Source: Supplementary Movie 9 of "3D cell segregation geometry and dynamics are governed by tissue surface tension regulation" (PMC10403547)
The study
The authors place vertebrate cell lines and zebrafish germ layer progenitors in suspension culture, alone or as mixtures of two cell types, perturb actomyosin contractility, and film how the cells group together and arrange themselves.

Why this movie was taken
It tests a cell type-specific perturbation of non-muscle myosin 2 in one cell type on its own. Two stably transfected subclones of A431 human epithelial carcinoma cells are shown side by side. Left (A431-ctrl): cells overexpressing an inactive, truncated mutant S100A4, the negative control. Right (A431-S100A4): cells overexpressing wild-type S100A4, which binds non-muscle myosin 2A and inhibits its assembly into filaments. Equal numbers of cells (about 3000 per well) were placed in non-adherent agarose microwells 800 µm in diameter. Phase contrast, with no fluorescent marker shown; 10 min per frame, printed clock from 0.8 h to 24.7 h. Scale bar 100 µm.

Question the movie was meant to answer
How do the size, outline and surface of the cell group change over time in each subclone, and do the two differ?

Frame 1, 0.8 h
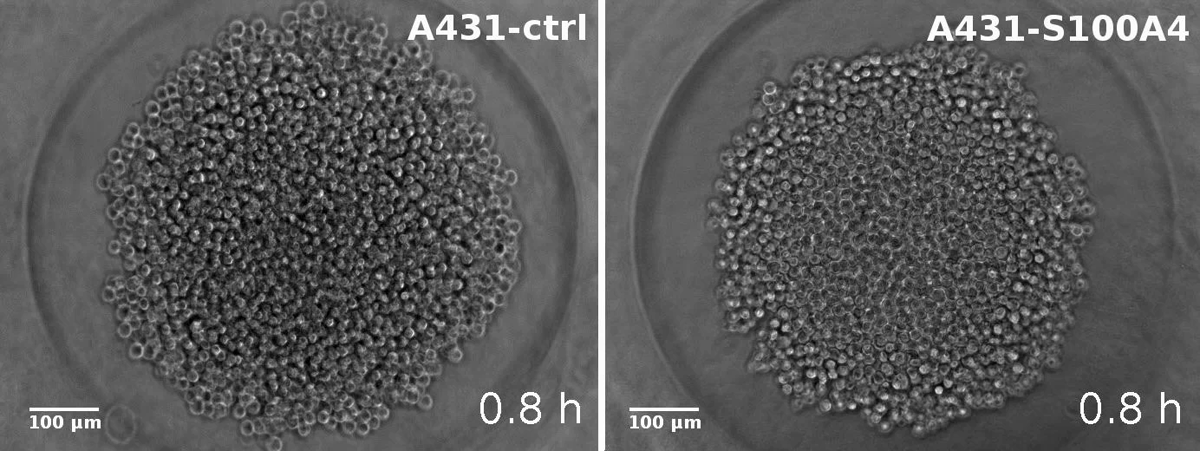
A431 carcinoma cells have settled onto agarose they cannot grip, so the only solid partners they have are each other. In epithelial cells generally, cadherins join neighbours, while the actomyosin cortex has two roles: its tension resists contact spreading, and when it is lowered at contacts but kept high on free surfaces, contacts expand and the group acquires a tissue surface tension that rounds and compacts it [PMC3722483]. Non-muscle myosin 2 filaments generate much of that cortical tension. In attached A431 cells, wild-type S100A4 binds myosin 2A and thins out stress fibres, while binding-deficient mutants do not; it selects 2A over 2B [PMC3343272]. The comparison therefore asks how much compaction and surface smoothing depend on myosin 2A; myosin 2B, if present, could still contribute.

At 0.8 h both populations are still loose, sedimented piles rather than tissues. Individual cells remain round and separately outlined, even in the control interior, which suggests that contacts are small and cortical tension still dominates cell shape. Rim cells protrude one by one, giving a bumpy edge with little sign of collective surface tension. The control pile is already somewhat broader (roughly 600 µm against 550 µm) and also darker at its centre, so it may hold more cells or lie deeper rather than just be more spread out. Later sizes should be judged against each group's own start.

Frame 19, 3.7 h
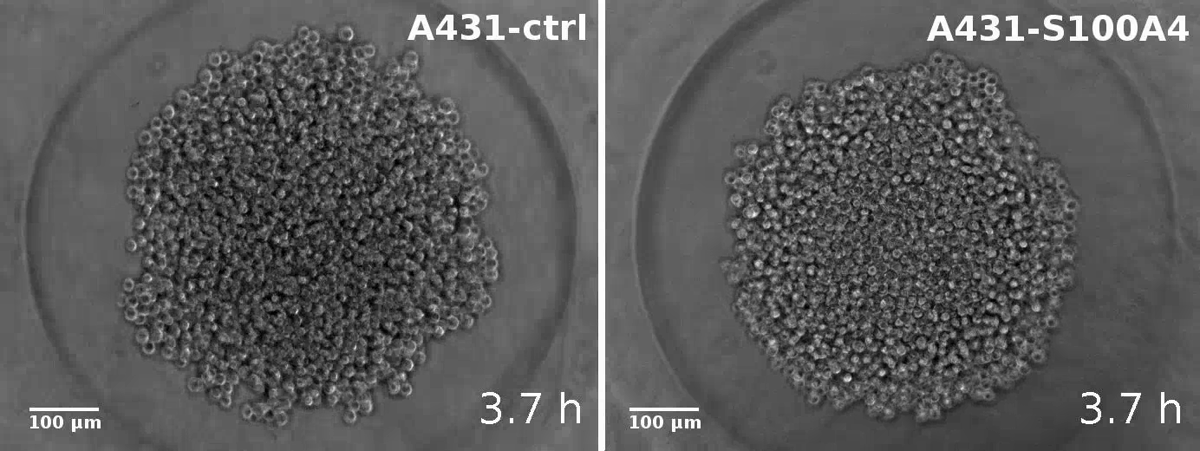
Both populations are beginning to pull together, with the cells drawing inward as neighbours stick to one another. The control group narrows from about 600 to 530 µm across, fairly steadily. The S100A4 group goes from about 555 to 510 µm, with most of that change before roughly 2.2 h. Relative to its own start, the control has therefore gathered somewhat more. This would fit a contribution from myosin 2A, but its looser initial spread could also explain it.

Adhesion still seems local. Rim cells in both groups cling in small clusters separated by notches, although the S100A4 group has closed its early gap along one side. Most cells remain round and individually outlined, so contacts probably have not expanded much, and neither edge has smoothed into a shared tissue surface. The smaller footprints probably mean that cells are packing more closely or piling up, but this view from above cannot measure thickness. S100A4 clearly does not prevent initial aggregation.

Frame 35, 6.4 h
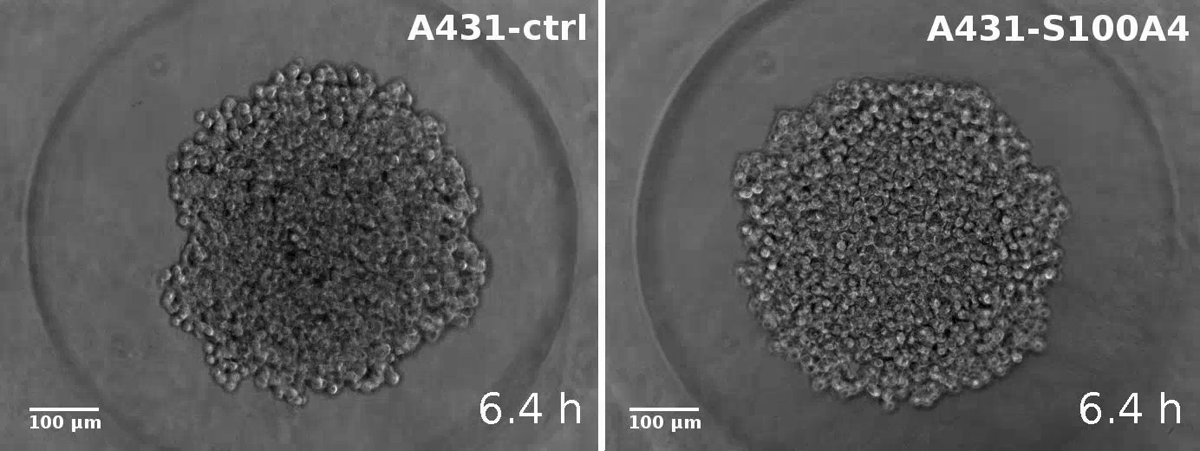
The control cells are now consolidating into a cohesive tissue faster than the S100A4 cells. The control group draws in steadily from about 530 to 465 µm across, while the S100A4 group goes from about 510 to 480 µm, with a somewhat larger loss along its other axis. Because the control began broader and is now similar in size or slightly narrower, its looser start alone explains the difference less well. A myosin 2A contribution to compaction becomes more plausible, though this is one group of each.

Inside the control, cell outlines blur and the core darkens, probably because contacts are expanding and cells are stacking more deeply. S100A4 cells remain more individually distinct, suggesting smaller contacts or a thinner pile.

Surface rounding lags behind compaction. Control rim cells pack closer yet still bulge, and the group keeps lobes and a notch on one flank, so shrinkage has not yet erased its initial irregularities. The S100A4 group is rounder overall but also bumpy, so overall roundness does not yet reveal which tissue has higher surface tension.

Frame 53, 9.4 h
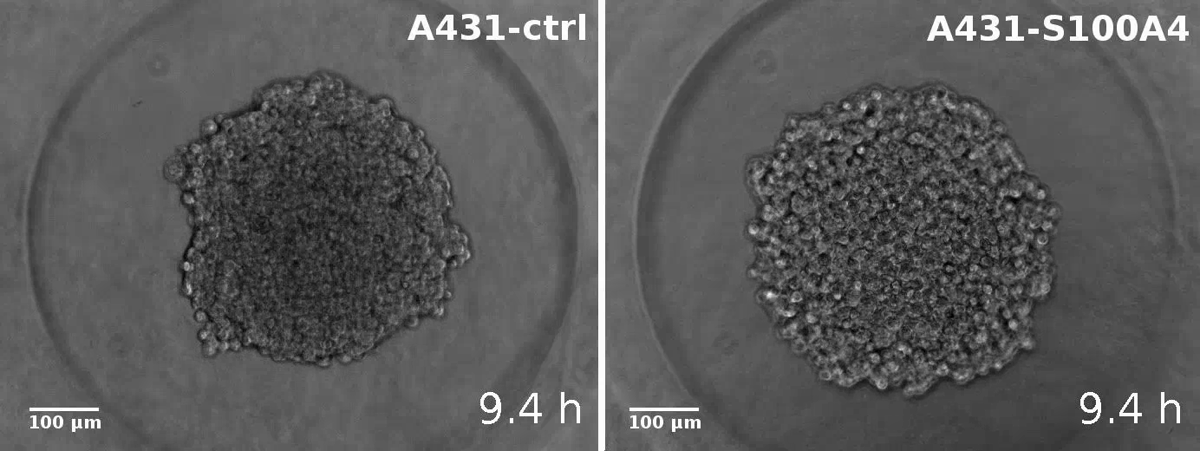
The control cells are starting to behave as one tissue with a surface of its own, while the S100A4 cells remain mostly a cohesive collection of individuals. The control group shrinks from about 495 to 420 µm along one axis. It narrows less along the other, about 465 to 440 µm, partly because small cell clusters still stick out from its flanks. Between these clusters, once-bulging rim cells have flattened into continuous, smooth stretches, and inner cell outlines have largely merged. Neighbours have probably expanded their contacts, while contractile free cortices pull the exposed surface taut. Smoothing is patchy, so tension has not yet drawn in every cluster.

The S100A4 group shrinks only slightly, to about 450 µm on both axes. Its rim cells still bulge, apart from a few short arcs, and many cells stay distinct. Its rounder outline therefore does not indicate higher surface tension. Reduced myosin 2A contractility would explain slower contact expansion and surface smoothing, although subclone differences in adhesion remain possible.

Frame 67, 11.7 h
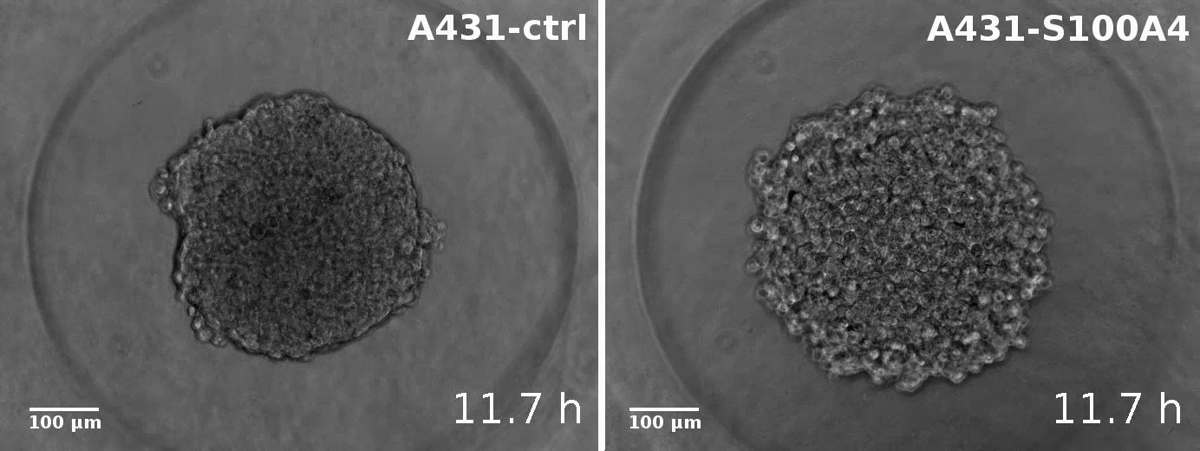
The control cells are now knitting their patchy smooth stretches into a nearly continuous tissue surface. Along the flank opposite the notch, rim cells that bulged separately at 9.4 h flatten one after another, leaving a taut edge by about 11.4 h that is interrupted mainly by one protruding cluster. The main body shrinks from roughly 415 to 380 µm along one axis and, excluding protruding clusters, from about 385 to 360 µm along the other. The simplest reading is that contacts keep expanding while contractile free cortices, now linked from cell to cell, minimise exposed surface. Two side clusters stand out as the body retracts and have not yet been drawn in. The one on this flank has already shortened and tightened by 11.7 h, so incorporation may simply lag where cells project furthest.

The S100A4 group barely shrinks, from about 445 to 435 µm. Its rim cells still bulge, inner cells stay distinct, and a small gap appears between cells near one edge. Its cells hold together but gain little shared surface tension, as expected if myosin 2A is limiting, although weaker adhesion could contribute.

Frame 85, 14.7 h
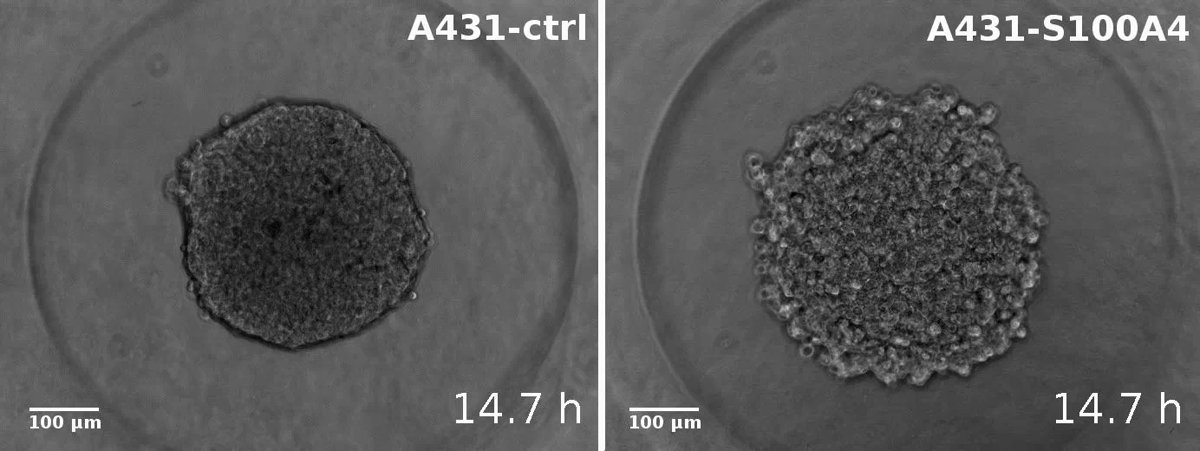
The control tissue now has a nearly continuous surface that it is tightening rather than building. Compaction slows: the main body shrinks from about 385 to 360 µm along one axis and 365 to 350 µm along the other. Around the notch, rim cells that still bulged at 11.7 h flatten into a mostly smooth margin by roughly 13 h. Both side clusters now largely merge with the margin, so projecting cells can be taken in once the surface around them is taut; a few rounded cells remain outside, perhaps poorly adhesive or dying. The slightly angular outline and persistent notch suggest that the surface smooths faster than the bulk cells can rearrange.

The S100A4 group stays near 435 µm, with bulging rim cells and a small cluster jutting further out. Its inner cells blend slightly into a finer-textured core, perhaps from modest contact growth or stacking. With cohesion maintained but surface smoothing absent, the contrast continues to fit weakened myosin 2A contractility, although adhesion differences remain untested here.

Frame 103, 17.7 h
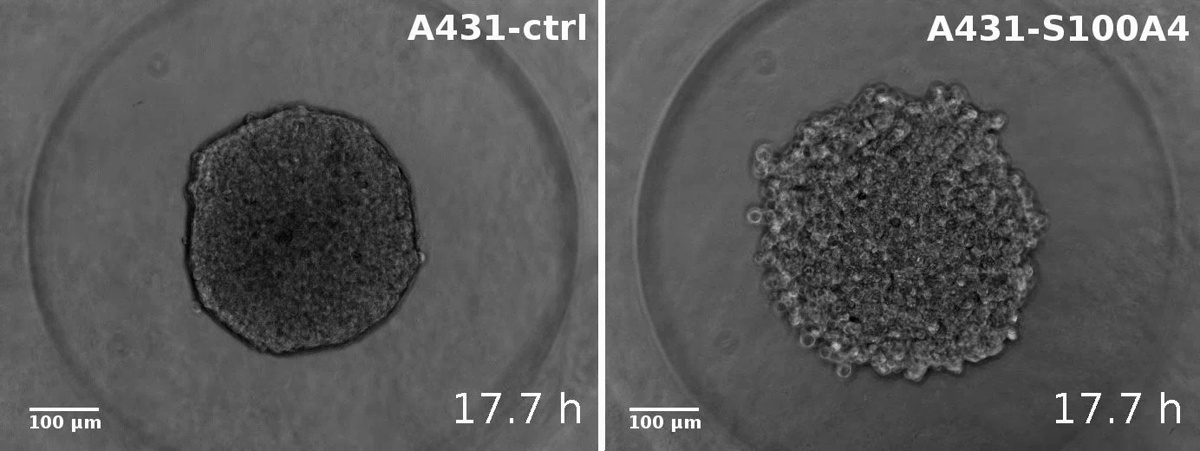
The control tissue is now finishing its surface and its footprint has nearly stopped shrinking. It narrows from about 350 to 330 µm along one axis and stays near 350 µm along the other. Its core nevertheless keeps darkening, from about 47% to 41% of the brightness of the medium, so the cells are probably still packing more tightly or stacking deeper. At the notched flank, rounded cells still protrude at about 15.7 h but are hardly visible outside the margin by about 17 h, and the notch straightens into a nearly flat edge. Surface tension may pull these cells in as their contacts widen; alternatively, they may slip above or below the margin, since the largest lay out of focus. A few small bodies stay on the surface. The margin remains slightly polygonal, so bulk cells may still be rearranging too slowly for the tissue to become fully round.

The S100A4 group stays near 420 µm on both axes, so its own shrinkage has almost stalled. Its core also darkens a little, though many inner cells can still be made out, and some rim cells blend into small lobes, suggesting modest contact growth. Notches and bulges persist, and a few round cells hang loosely at the edge. Adhesion is therefore not absent; what seems missing is enough contractile tension at the free surface to turn local contacts into a smooth, shared one, though weaker adhesion remains possible.

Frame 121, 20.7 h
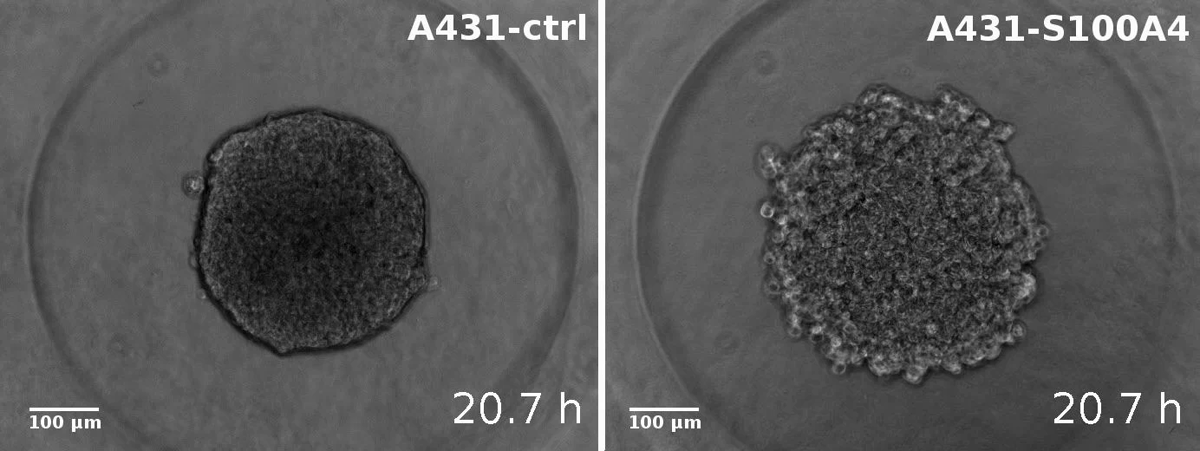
The control tissue has reached a near-steady outline: it stays about 330 µm across one axis and 350 to 355 µm along the other. Its interior is not yet steady, since the core darkens further, from about 41% to 36% of the medium's brightness, as expected if cells still pack closer or the tissue thickens. The margin remains taut, with only slight rounding and a few persistent corners, so surface tension is probably nearly balanced by the packed cells' resistance. Not every cell is held within this surface. From about 18 h a small group of rounded bodies appears outside the once-notched flank, where rounded cells had gone from view about an hour earlier, so the same cells may be coming back out. By about 20 h the bodies have drawn together into one lumpy ball some 30 µm wide, broader than a typical single cell here. They may be dying or poorly adhesive cells squeezed out of the surface, or cells that never joined it.

The S100A4 group nearly holds its size, near 405 by 425 µm, but at a larger footprint and with a bulging rim. Small interior gaps close, the core becomes finer-textured and one flank smooths locally. Just beside that flank, however, a bright clump of rim cells bulges out and the notch next to it deepens, while a few round cells still hang loosely at the edge. Adhesion therefore still works, but surface gains in one place are offset by losses in another, which fits low surface tension from weakened myosin 2A. The slow approach to this plateau makes a simple delay less likely without excluding it.

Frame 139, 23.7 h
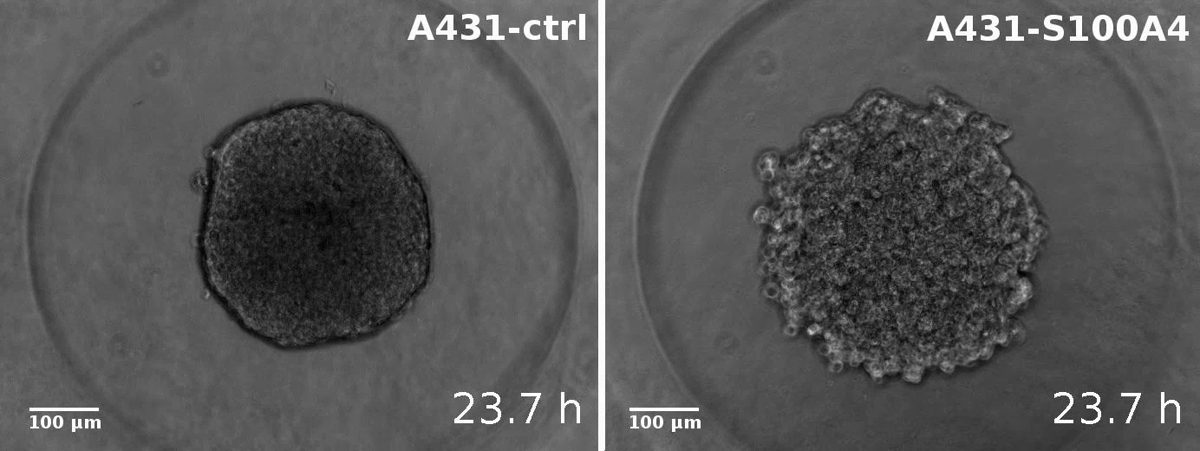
Both groups now hold their outlines, with almost no further change in footprint, but neither interior is static: the core keeps darkening relative to the medium, from about 36% to 33% in the control and 62% to 59% in the S100A4 group. Cells are probably still packing or stacking slightly, or multiplying, at constant width. The control stays near 330 by 355 µm while its surface makes small corrections: a bump on one flank flattens into the margin by about 23 h, and a pointed corner at the base blunts by 23.7 h. Surface tension is probably still acting, but against cells too closely packed to let the outline become round. The lumpy ball outside the margin stays attached for the full three hours without being drawn back in, as expected if its cells are dying or poorly adhesive. From about 22 h a small round cell also stands out at the corner beside it.

The S100A4 group stays near 415 by 430 µm. Its rim cells shift and round up individually, and along one flank they stand out slightly more than before, so the local smoothing noted earlier is not spreading. The deep notch beside the bright clump also stays open. These cells remain cohesive and mobile yet do not form a taut shared surface, which fits low tissue surface tension from weakened myosin 2A, although contact adhesion is not measured here.

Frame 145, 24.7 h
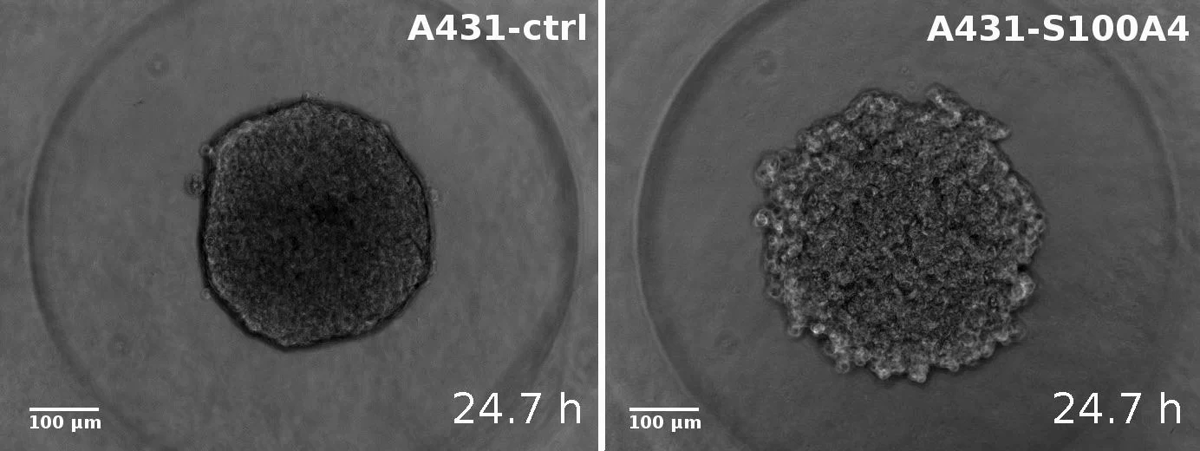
Neither group's footprint shrinks appreciably in this last hour, so both outlines hold to the end. The control stays near 330 by 360 µm inside its taut margin. The small rounded cell already sitting at the corner beside the lumpy ball stands out further around 24.1 to 24.5 h, joined to the tissue by a short, bright neck, then lies closer to the margin again. The ball itself stays in place. Small bodies also come and go outside the opposite flank from about 23.9 h, and another is there at 24.7 h. These may be dying cells, blebs or poorly adhesive cells on a surface that otherwise stays smooth; none is seen to leave, so expulsion is not shown.

The S100A4 group stays near 420 µm, and its bulging rim clusters and deep notch keep their positions, so no shared surface forms.

Overall, the control footprint narrows from roughly 600 to 330 µm and the S100A4 group's from 555 to 420 µm. The cells cohere in both, but only the control develops a tight, smooth tissue. This supports myosin 2A contractility as a main source of surface tension, although one group of each cannot exclude adhesion or growth differences between subclones. Nor are contractility and adhesion fully separable, because in MDCK epithelial cells loss of myosin 2A itself weakens cell-cell adhesion [PMC5992523].

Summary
A431 cells that cannot grip agarose build a tissue by adhering to each other. As known from other work, actomyosin tension on free surfaces then helps contacts widen and rounds the group [PMC3722483]. At 0.8 h both populations are loose piles of separate round cells, about 600 µm (control) and 555 µm (S100A4) across. Both draw together by 3.7 h, so S100A4 does not prevent aggregation.

They clearly diverge by 6.4 h. Control cells lose their individual outlines, probably as contacts expand and cells stack. Their rim flattens in patches by 9.4 h and becomes nearly continuous by 14.7 h. Shrinkage slows from about 12 h, and the footprint is almost steady from about 17 h, near 330 by 355 µm. S100A4 cells compact early, shrink only slowly after about 9.4 h and finish near 420 µm. Their core becomes finer-textured, but rim cells keep bulging to 24.7 h. Cohesion therefore forms in both, but a taut shared surface only in the control, as expected if myosin 2A supplies much of the tissue surface tension.

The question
The subclones clearly differ. The control narrows by about 45%, from 600 to 330 µm, and its notched, bumpy edge becomes smooth, though slightly polygonal. The S100A4 group narrows by about 25%, from 555 to 420 µm, becomes roughly round overall, and stays bumpy. Frames at 0.8 and 6.4 h show similar starts and early divergence; 14.7 h shows the surface contrast, and 20.7 and 24.7 h show that it persists. A short delay cannot explain this, but much slower compaction beyond 24.7 h remains possible.

The movie answers the descriptive question clearly, but the mechanism only partly. Wild-type S100A4 does bind myosin 2A and reduce stress fibres in attached A431 cells [PMC3343272], yet this movie shows one group of each, from above, without measuring thickness, myosin, adhesion or tension. The control pile also starts broader and darker, so it may hold more cells. Adhesion, growth or clonal differences remain possible, and lower myosin 2A could itself weaken adhesion, as it does in MDCK cells [PMC5992523].

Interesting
The control's outline stops shrinking before its interior stops changing. Its core keeps darkening relative to the medium, from about 45% at 16.7 h to 32% at 24.7 h, and the S100A4 core does so more mildly. Cells may be packing tighter, the tissue may be thickening, or cells may be dividing. I am sure of the darkening, unsure of the cause. Volume imaging with nuclear counts could separate these.

The control surface smooths before the tissue becomes round: corners persist at 14.7 h and still at 24.7 h. Surface cells may link their contractile cortices while bulk cells rearrange too slowly, though rearrangement is not measured here. I am confident of the shape, less of the cause. Live actin and myosin imaging, nuclear tracking and local laser cuts at the margin could test it.

In the S100A4 group, inner cells gradually blend while rim cells stay bulged, and a notch at the rim deepens after about 18.5 h. Contact growth may need less myosin 2A than surface flattening, or residual myosin 2B, which S100A4 does not target [PMC3343272], may support it; stacking could also blur outlines. I am moderately sure of the pattern. Confocal contact angles, cadherin staining and myosin 2B depletion would help.

Rounded bodies appear outside the taut control margin at about 18 h, near where rounded cells had gone from view about an hour earlier. They gather into one lumpy ball, wider than a typical single cell, that is not drawn back by 24.7 h. Its cells may be dying, extruded or poorly adhesive. I am sure the ball persists, unsure of its identity. Caspase and membrane-integrity reporters with single-cell tracking could distinguish these.

